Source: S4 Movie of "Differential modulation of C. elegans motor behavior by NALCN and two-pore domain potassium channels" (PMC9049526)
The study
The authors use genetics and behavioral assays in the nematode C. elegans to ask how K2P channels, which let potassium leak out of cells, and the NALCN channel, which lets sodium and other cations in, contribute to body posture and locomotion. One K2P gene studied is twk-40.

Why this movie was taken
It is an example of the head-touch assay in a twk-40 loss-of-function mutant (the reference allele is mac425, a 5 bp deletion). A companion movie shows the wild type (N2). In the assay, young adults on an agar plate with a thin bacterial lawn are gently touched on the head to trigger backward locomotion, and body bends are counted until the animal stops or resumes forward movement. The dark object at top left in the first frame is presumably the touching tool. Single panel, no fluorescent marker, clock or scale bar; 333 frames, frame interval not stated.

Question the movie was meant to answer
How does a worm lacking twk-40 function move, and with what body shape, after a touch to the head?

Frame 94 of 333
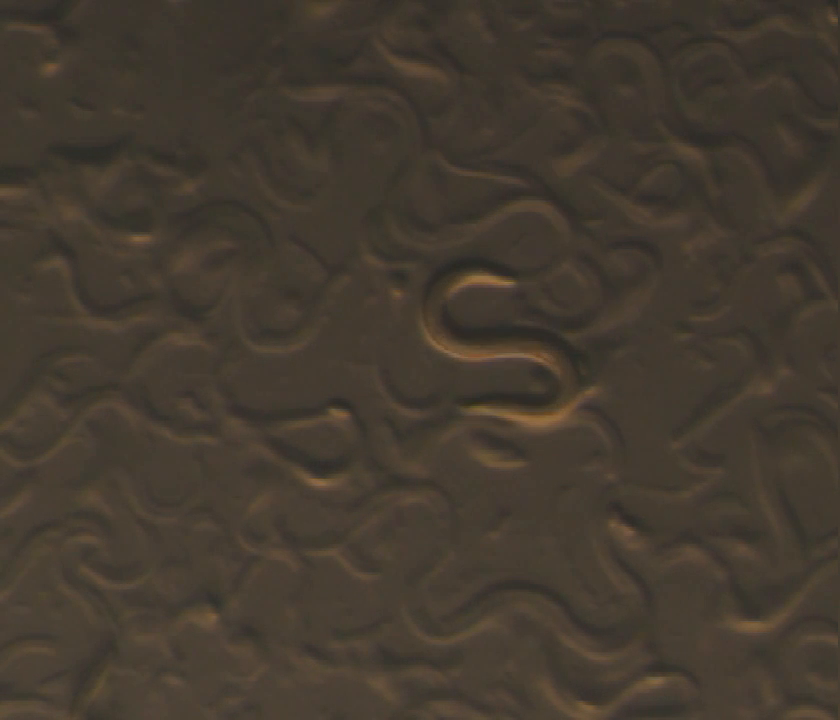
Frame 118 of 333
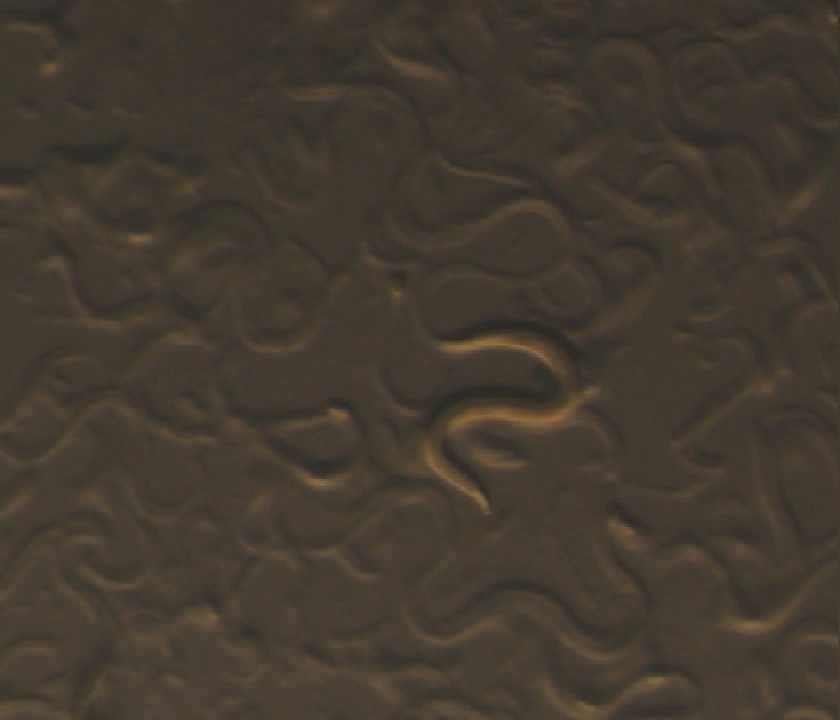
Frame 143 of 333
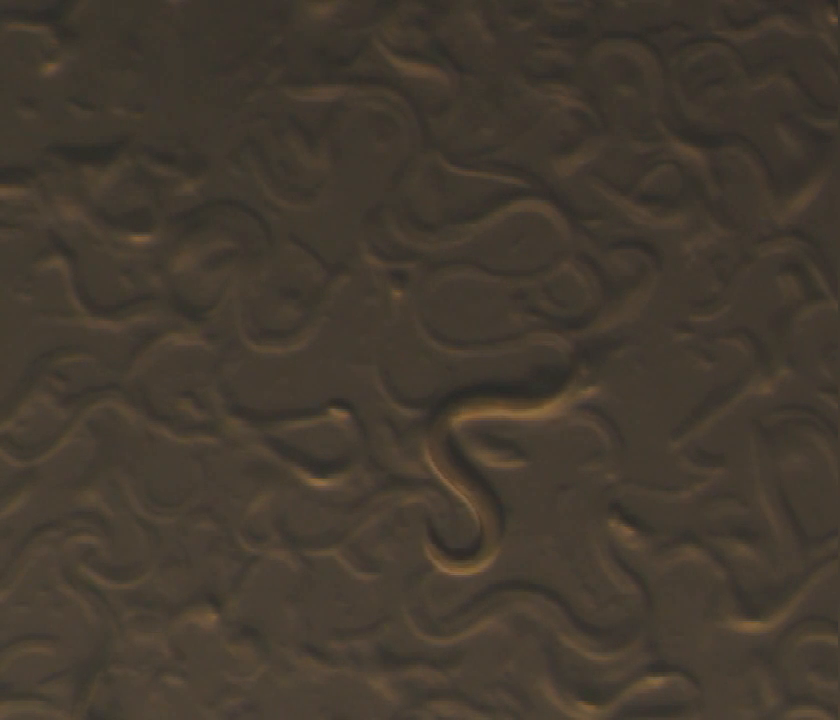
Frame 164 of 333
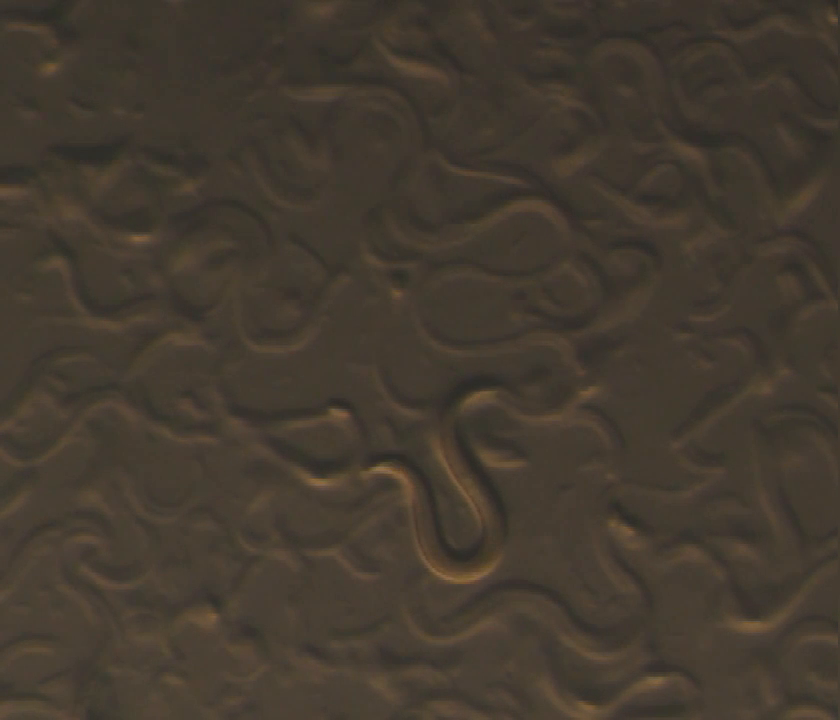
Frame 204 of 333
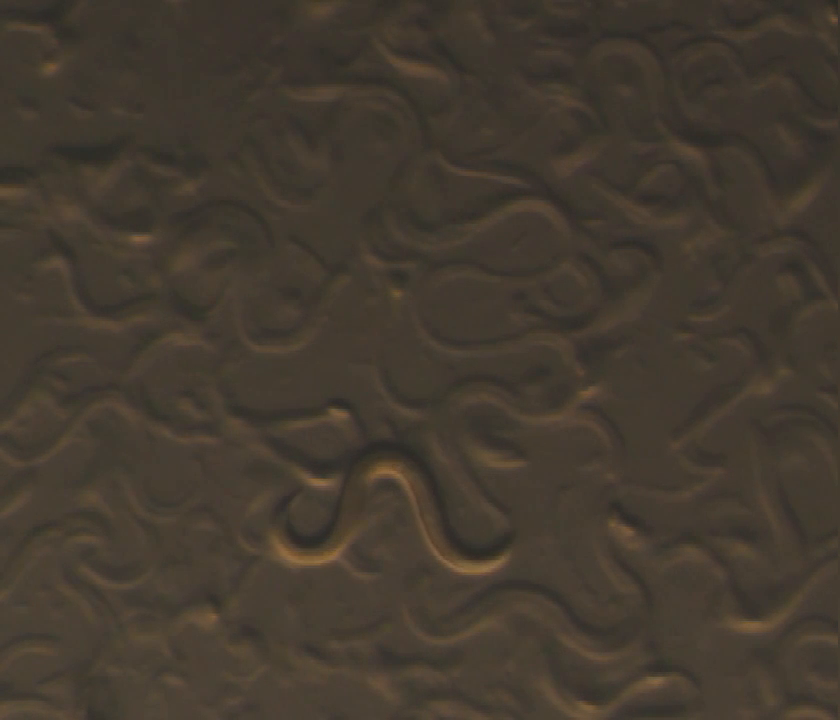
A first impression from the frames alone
Backward bends alternate deep and shallow by side, so the variation in depth looks like a lasting dorsoventral bias. The notes say bend depth varies between cycles, but across the whole movie it follows a period-two pattern. Odd bends, all to one side, are hairpins or closed hooks: bend 3 at frame 94, bend 5 at 160, bend 7 at 217-231 and bend 9 at 290. Even bends, to the other side, are more open: bend 4 is a V at 118, bend 6 an arch at 198-207 and bend 8 an arch at 254. By eye, odd bends turn the body about 180 degrees or more and even bends about 120-150. Bends 1 and 2 are nearly equal, so the bias appears or grows during the reversal. The final head coil is on the even side. If that is ventral, as in most omega turns, the deeper tail bends are dorsal. Inference: losing TWK-40 could unbalance dorsal A-type (for example DA9) against ventral A-type output, or weaken D-type inhibition unequally. The paper's question about posture would then involve bias as well as amplitude.

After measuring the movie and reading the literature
Mutant worm's reversal turns more to one side
In one reversal of one twk-40 mutant worm, the later bends to one side turned the body about 210 degrees and those to the other side about 160 degrees, so its path curled round; why is not known.

Tests this claim needs could not be run: the dorsal side is unmarked, no second twk-40 single-mutant reversal is available, and there is no rescue or groove-free lawn. What follows concerns one reversal of one worm.

A worm backing away from a head touch sends bends from tail to head. If bends to one side turn the body more than those to the other, the path curls. The first reader saw this, and for bends 3-9 the pixels agree. I fitted midlines in 13 frames and measured turning within each bend. Among bends clear of both body ends, 3 of 3 odd bends turn 196-218 degrees and 4 of 4 even bends 132-176. Bend 2 is the weak point: it read 175 mid-body but about 200 near either end, matching bend 3. The pattern is secure from bend 4, and may or may not have been there from the start.

The deep bends are longer (0.48 against 0.38 of the body), not tighter. A plain constant offset should also have raised peak curvature on the deep side, and it did not. So the form is a curving reversal, but its wave-level origin is open.

Controls are thin. The N2 reversal is nearly symmetric, 124 against 137 degrees, with a small noisy difference of the same polarity. The twk-30 reversal makes one sharp turn without lasting bias, and forward twk-40 is unequal, 157-202 against 132-144 over six lobes. Two coiling movies cannot be scored. A side difference thus appears in 1 of 5 other movies. Because that one is forward, it does not favour a backward-only cause such as DA9.

Old grooves remain a rival. The tail enters one in bend 7, and shallow bends 6 and 8 lie on rougher agar than deep bend 5, so grooves might have kept them open. Bends 1-3 were not tested.

The head finally curls to the shallow side. Wild-type touch-evoked omega turns are ventral, so the deep side may be dorsal; the vulva is not visible.

In Figs 1 and 3, Table 1 and the passages read, the paper's curvature index is unsigned and bends are only counted. Other figures were not opened. Nearest known: wild-type escape reversals carry an overall bending shift that predicts reorientation. Unequal flexures and circling after DD, VD or AS manipulation are also known.

My verdict is a real side difference in this reversal, of a known kind. Ordinary variation is the likeliest origin (55%), grooves or a twk-40 effect each about 20%.

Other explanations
Likely origins of the side difference, summing to 100%:

1. Ordinary variation in curving between worms or trials: about 55%. For: wild-type reversals show variable overall bending that predicts reorientation; n=1. In N2 S3 the side opposite the final coil is also slightly deeper (137 vs 124, within noise), the same polarity as here. Against: that N2 difference is about a quarter as large.

2. Grooves and old tracks: about 20%. For: the tail enters a groove in bend 7; shallow bends 6 and 8 lie on more textured agar (percentiles 55-77 and 88-94) than deep bend 5 (35-42), so grooves could have held the shallow bends open. Bend 7 sits at 63-69 and bend 4 at 64-69. Against: deep bend 5 needs no groove; the sign is constant. Bends 1-3 were not tested.

3. A real twk-40 effect on dorsoventral balance, by any neuron class (D-type, AS or A-type): about 20%. For: S2, same genotype, is asymmetric. Against: sides unmarked, one worm per movie.

4. Measurement, hand-seeding or lighting artefact: about 5%. Against: overlays fit and jitter is small.

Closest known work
PMC5030097 (passages opened), nearest. Same: wild-type escape reversals have a shift in the overall-bending mode strongly correlated with reorientation; mean reversal reorientation +0.13 pi (about 23 deg). Differs: wild type, N=91, laser stimulus. I infer its mean shift is ventral, opposite to this worm if the head curl is ventral. Left as new: only one larger example, in a twk-40 mutant.

PMC3614513 (passages opened). Same: unequal flexures give circling after DD (dorsal) or VD (ventral) ablation. Differs: ablation, no K2P mutant.

PMC6173582 (passages opened). Same: AS activation gives dorsal bias and circling. Differs: optogenetics.

PMC12393025 (passages opened): a tracker that labels sides; nothing on twk-40 seen.

PMC5780044 and PMC8966088: not opened, search abstracts only.

No twk-40 bend-side result in the searches, which cover open PMC titles and abstracts only.

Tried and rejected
First snake fit drifted off the worm and was discarded. Automatic skeletons failed in S2 and early S7, so S2 was hand-seeded and S7 used from frame 110. Vulva search found nothing usable. "Deeper means tighter" was rejected. A pure constant-offset account, stated in my first draft, was dropped because peak curvature does not support it. My first draft's statement that bends 1 and 2 clearly differ was withdrawn because bend 2 measured 175-203 depending on frame.

